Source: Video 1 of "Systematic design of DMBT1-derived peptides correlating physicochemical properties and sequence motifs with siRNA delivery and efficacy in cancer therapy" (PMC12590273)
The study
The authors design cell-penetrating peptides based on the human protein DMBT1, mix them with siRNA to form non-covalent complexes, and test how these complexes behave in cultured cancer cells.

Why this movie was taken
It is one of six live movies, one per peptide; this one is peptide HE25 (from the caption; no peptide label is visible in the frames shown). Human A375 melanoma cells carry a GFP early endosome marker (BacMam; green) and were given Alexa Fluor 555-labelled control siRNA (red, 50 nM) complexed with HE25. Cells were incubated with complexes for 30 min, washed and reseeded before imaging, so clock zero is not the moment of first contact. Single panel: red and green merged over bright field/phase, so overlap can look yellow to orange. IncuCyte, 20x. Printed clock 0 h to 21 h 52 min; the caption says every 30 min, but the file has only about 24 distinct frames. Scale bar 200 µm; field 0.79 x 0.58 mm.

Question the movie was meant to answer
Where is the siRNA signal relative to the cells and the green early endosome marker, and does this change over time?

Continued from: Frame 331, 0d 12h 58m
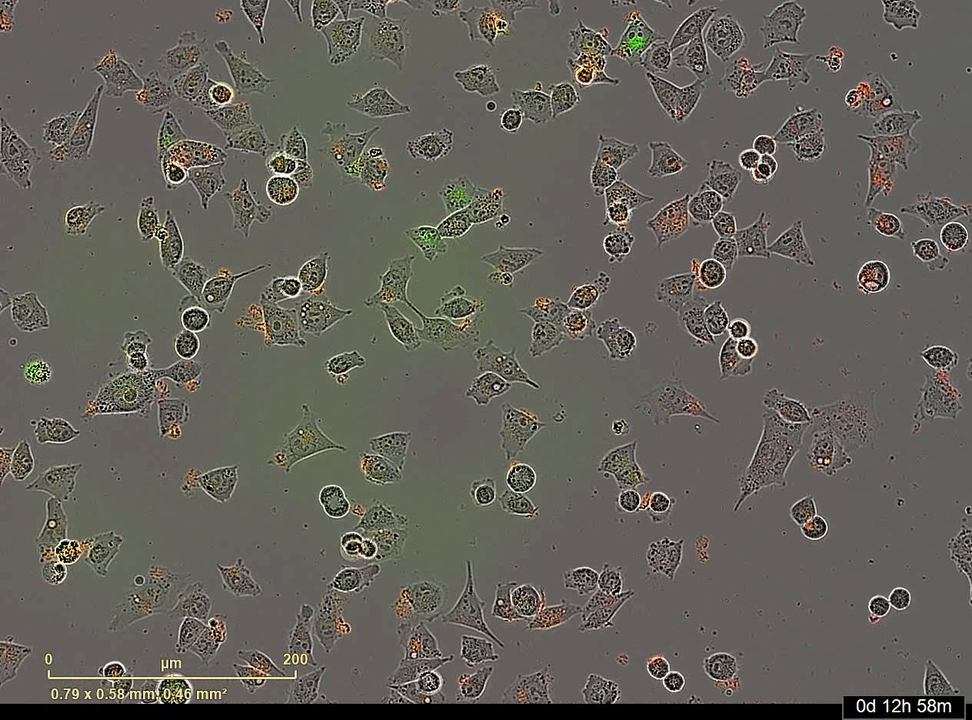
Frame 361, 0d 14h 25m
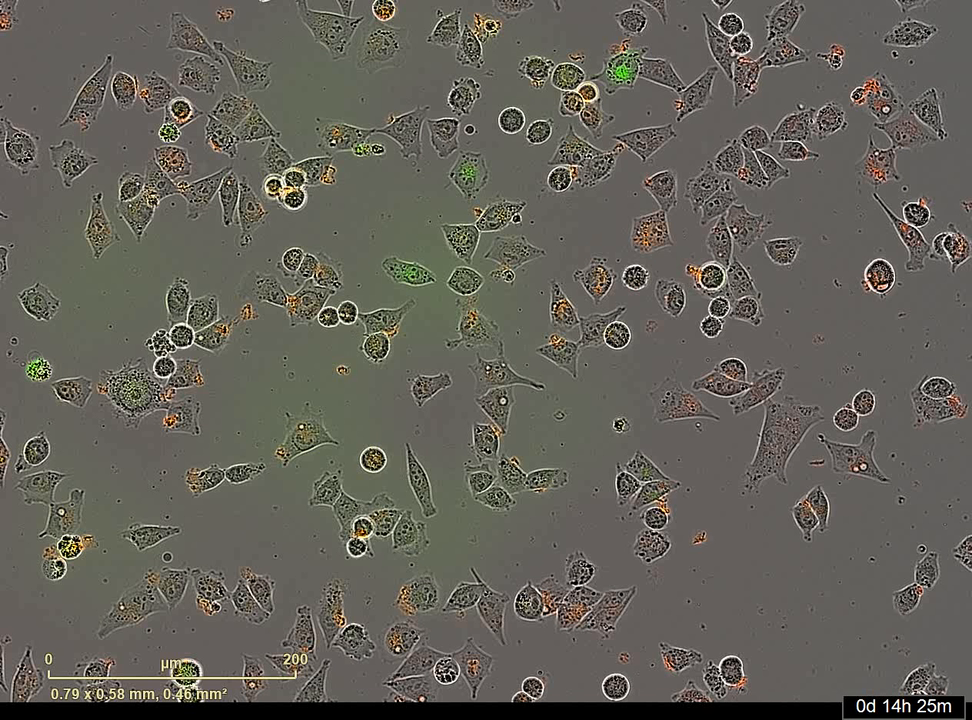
The A375 cells are leaving some siRNA behind as they migrate and carrying other deposits along, so part of the cell-associated signal was never securely internalised. Left of centre, a small spread cell with a siRNA clump at its margin has moved off, and a compact deposit remains near where the clump lay. Surface-bound complex stuck to the substrate, or material shed by the cell, would explain it. The round siRNA-bearing body caught between two cells at 12 h 58 min is gone from there, and a similar one lies among cells about 30 µm away, probably dragged by them.

Division continues. The large siRNA-bearing round cell at upper left has given way to a cluster of small round cells with signal in more than one, which supports mitosis with shared cargo, though one may be a neighbour. At lower right, two round pairs have flattened.

The marker-bright sisters have more than doubled their separation, to about 95 µm, and one has left its siRNA-bearing neighbours. Both still show little siRNA, which argues that the nearby cargo belonged to other cells. At upper left, one spread marker-positive cell has probably become a small, granular round body, possibly stressed or dying. Farther right, a small marker-bright body beside another is not new, because one has occupied almost the same place since 0 h. siRNA remains granular, with no visible cytoplasmic release.

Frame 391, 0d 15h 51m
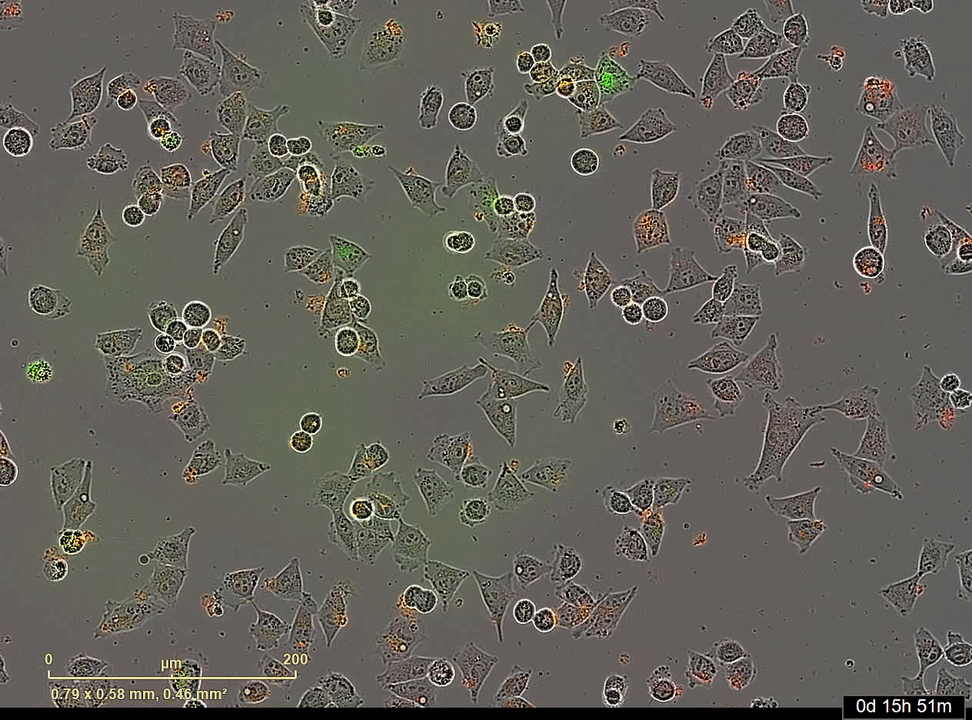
The A375 cells are dividing while their neighbours migrate, and this movement changes which siRNA lies near endosome marker without requiring any trafficking between compartments. Near the centre, two siRNA-poor cells have each given way in place to a touching pair, consistent with mitosis. Little siRNA accompanies either pair, so low-cargo lineages probably become more common without any siRNA release.

The marker-bright sisters are now about 120 µm apart. One has probably moved about 50 µm to join the siRNA-bearing left-centre group, although its marker-rich body remains largely separate from their cargo. The other has shifted toward a compact siRNA deposit that kept its position as the cells around it changed, and now nearly touches it. This is proximity by migration; possible new uptake is not shown.

The deposit left behind earlier has also stayed put, supporting attachment to the substrate. The upper marker-bright cell still keeps siRNA mainly outside its marker-rich area. Cargo elsewhere remains granular, with no visible cytoplasmic spread.

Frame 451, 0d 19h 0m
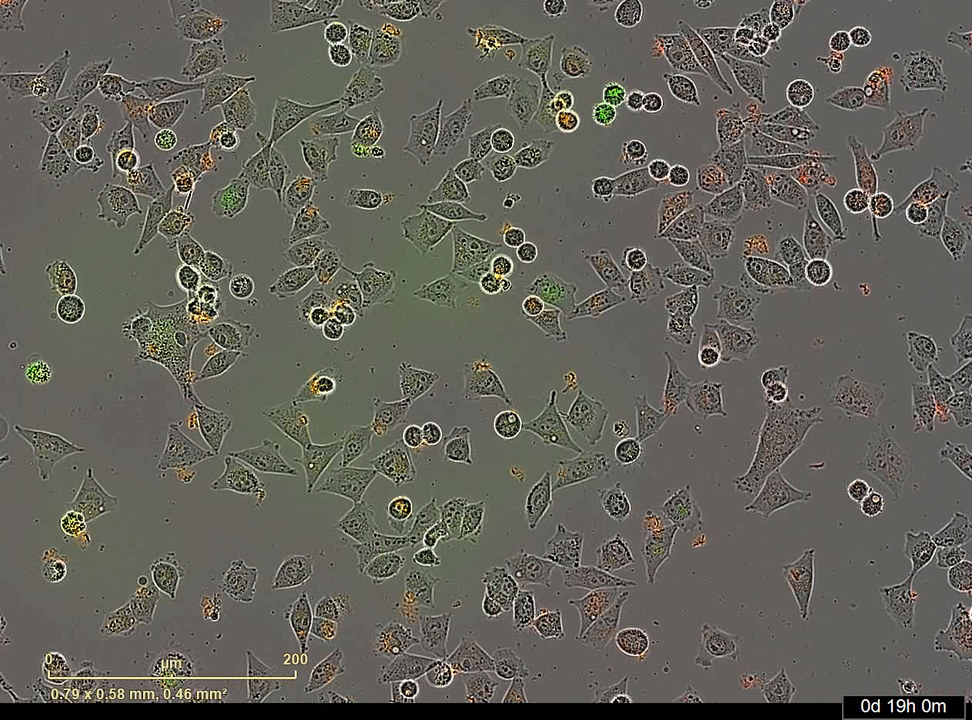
The upper marker-bright A375 cell has probably divided, passing early endosomes to both daughters: two touching round cells, both full of marker, now lie near where it was spread. Neither shows much siRNA, so the cargo around the parent probably belonged mostly to neighbours. As with the earlier sisters, dispersed endosomes reach both daughters.

One of those sisters has migrated about 100 µm and left the siRNA-bearing left-centre group without acquiring visible cargo; the other is probably the marker-bright cell now beside a siRNA-bearing round cell. At 16 h 41 min that sister lay against the compact siRNA deposit it had been approaching. The deposit is now gone from its place and the sister has moved on, yet no matching clump is visible in it. Contact was made, but uptake is not shown.

The compact deposit left of centre touched a rounded pair at 16 h 41 min and has also gone; a rounded siRNA-bearing cell lies close by. Cells probably dislodged or collected both deposits, so external complexes may still be gathered late, although internalisation is not shown. At right, the long-rounded siRNA-bearing cell has probably moved and become a doublet, with signal in both partners and somewhat more in one. siRNA remains granular, with no visible cytoplasmic release.

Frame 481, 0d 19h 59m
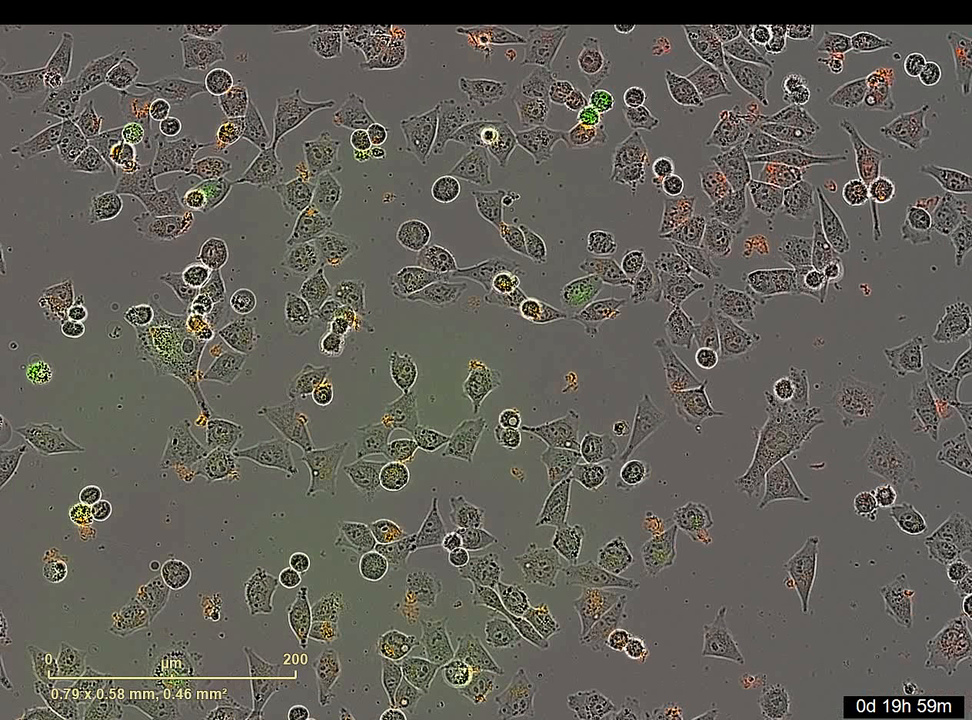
The A375 cells are still dividing, and cargo arrangement again predicts how the siRNA is shared. At lower right, a large round cell with scattered siRNA has become a doublet in place, with signal in both partners. At far left, a round siRNA-poor cell also became a pair, while the cargo stayed with its neighbour, so low-cargo cells increase without any release.

Left of centre, a cell has moved off, leaving a small siRNA deposit where its edge clump lay. That clump was probably stuck to the substrate or shed.

The marker-bright cell beside the siRNA-bearing round cell has moved about 20 µm away without visible cargo, which weakens the case for uptake. The other marker-bright cell now lies under a round siRNA-rich cell, so their overlap is probably stacking. The upper marker-bright pair is still round after an hour, longer than many pairs here.

siRNA remains granular, with no visible cytoplasmic spread.

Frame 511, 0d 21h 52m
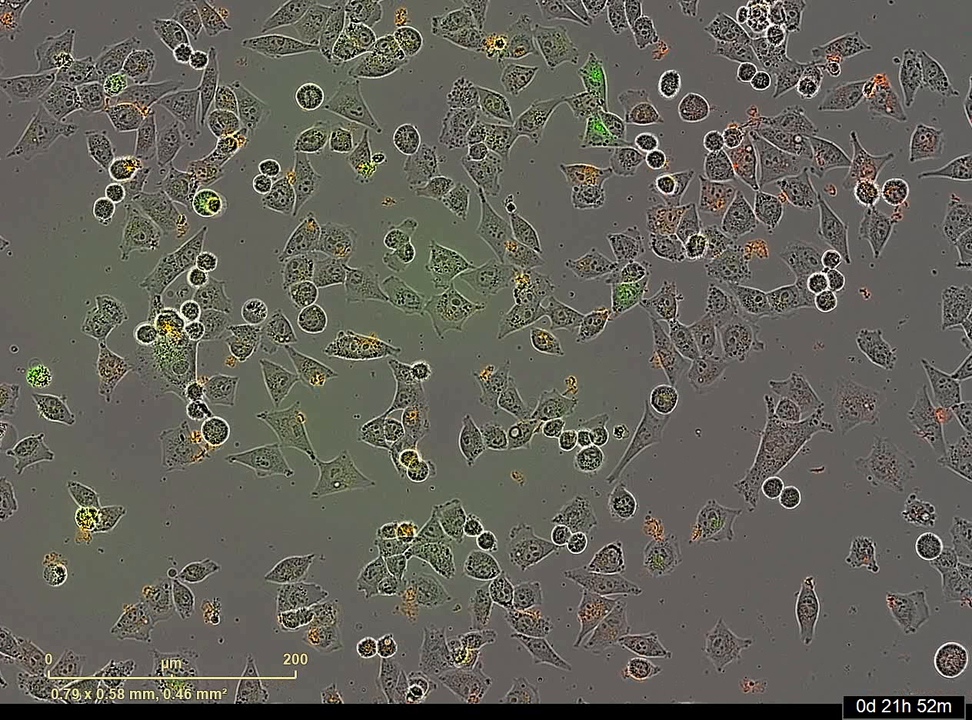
The upper marker-bright A375 pair has now flattened into two spread cells, both full of early endosome marker, nearly equally bright and with little siRNA, which supports the division suggested at 19 h 0 min. The siRNA-free marker-bright cell has moved about 40 µm and still shows no obvious cargo. Its probable sister now appears rounded, with a smaller siRNA-rich body inside its outline. This could be the earlier stacking in tighter form, or engulfment of that neighbour; either would bring siRNA close to marker without ordinary endosomal uptake.

Near that cell, a flat cell has moved off and its edge clump stayed put, so this cargo was probably surface-bound or shed. Farther down, a rounded siRNA-rich cell has probably respread with its clump intact.

After nearly 22 h, visible siRNA remains granular and mostly separate from bright marker. Division, migration and shedding explain much of where it now lies, but not how little remains: displayed signal across the field is down to roughly a fifth of its 0 h value, although cells cover nearly twice the area. Degradation, export, dispersal and dye bleaching cannot be separated here. Sparse marker and possible dim release leave endosomal escape unresolved.

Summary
HE25 carries siRNA to A375 cells non-covalently, and endocytosis is the expected main entry route. At 0 h most cells already carried siRNA as grains and clumps, often beside the nucleus or at cell edges. The cells spread and migrated over the first hours and divided throughout. Pairs appeared from about 1 h, and a spread–round–doublet sequence was seen by 5 h 4 min. By 21 h 52 min cells covered nearly twice the area, and many had little visible siRNA.

Displayed siRNA signal summed over the field fell from the start, to about half by 3 h 20 min, a quarter to a third by 10 h 51 min and roughly a fifth at the end. Division cannot lower a field total, so label was also degraded, exported, released from surfaces, dispersed below detection or bleached. Some off-cell deposits dimmed while others held steady, so uniform bleaching is not the whole cause.

Clumped cargo often went mainly to one daughter, whereas scattered grains tended to reach both. Some edge clumps stayed behind when cells moved away (3 h 20 min, 14 h 25 min, 21 h 52 min), and other deposits were overrun and carried or dislodged by cells (5 h 4 min to 8 h 1 min, 12 h 58 min, 19 h). Part of the cargo was therefore probably surface-bound or shed. Two marker-bright cells probably divided, at about 9 h 51 min and 19 h, and both daughters received endosome marker.

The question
The movie answers this partly. siRNA is cell-associated from 0 h, granular, mainly perinuclear or at margins, with some deposits off cells. It stays granular to 21 h 52 min while falling both per cell and in total. In the brightest marker-positive cells, siRNA and early endosome marker are mostly separate (5 h 4 min, 9 h 51 min, 14 h 25 min, 21 h 52 min). Close overlaps, as at 6 h 28 min and 19 h 59 min, fit round siRNA-bearing cells stacked on marked cells. Yellow signal within the marker-channel haze is not reliable colocalisation, and similar haze covers cell-free areas in two other peptide movies from this study.

Early trafficking preceded the clock, few cells show clear marker, and late endosomes are unlabelled. In one followed cell the marker became bright only over the first 5 h, after loading. The movie therefore demonstrates neither early endosome exit nor cytosolic escape. Escape is generally thought to be very inefficient (PMC9968291), and dim release could be missed.

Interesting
1. Daughters often inherit unequal siRNA (2 h 2 min, 5 h 4 min), while marker-bright pairs share endosomes nearly evenly (9 h 51 min, within about 5%). Clustered cargo may produce uneven doses and uneven silencing. Confidence is moderate; most divisions fall between frames. Test with five-minute imaging, a nuclear label and a knockdown reporter followed by lineage.

2. Marker-bright cells carry little siRNA (10 h 51 min, 14 h 25 min, 21 h 52 min). In the lineage followed from 0 h, marker was faint soon after loading, so strong expression probably did not block uptake there; BacMam exposure or chance could. Confidence is low, with few independent lineages. Test by flow cytometry of marker against siRNA, with and without BacMam.

3. Cells leave siRNA deposits and also remove them. One overrun at 5 h 4 min moved about 11 µm with its cell by 6 h 28 min, and two late ones disappeared after cells touched them (16 h 41 min to 19 h). Surface-bound complexes may thus pass between cells. Shedding and mechanical pick-up are moderately supported; internalisation is speculative. Test with a heparin or trypsin wash, a membrane-impermeant quencher, and unloaded, separately labelled cells seeded onto the deposits.

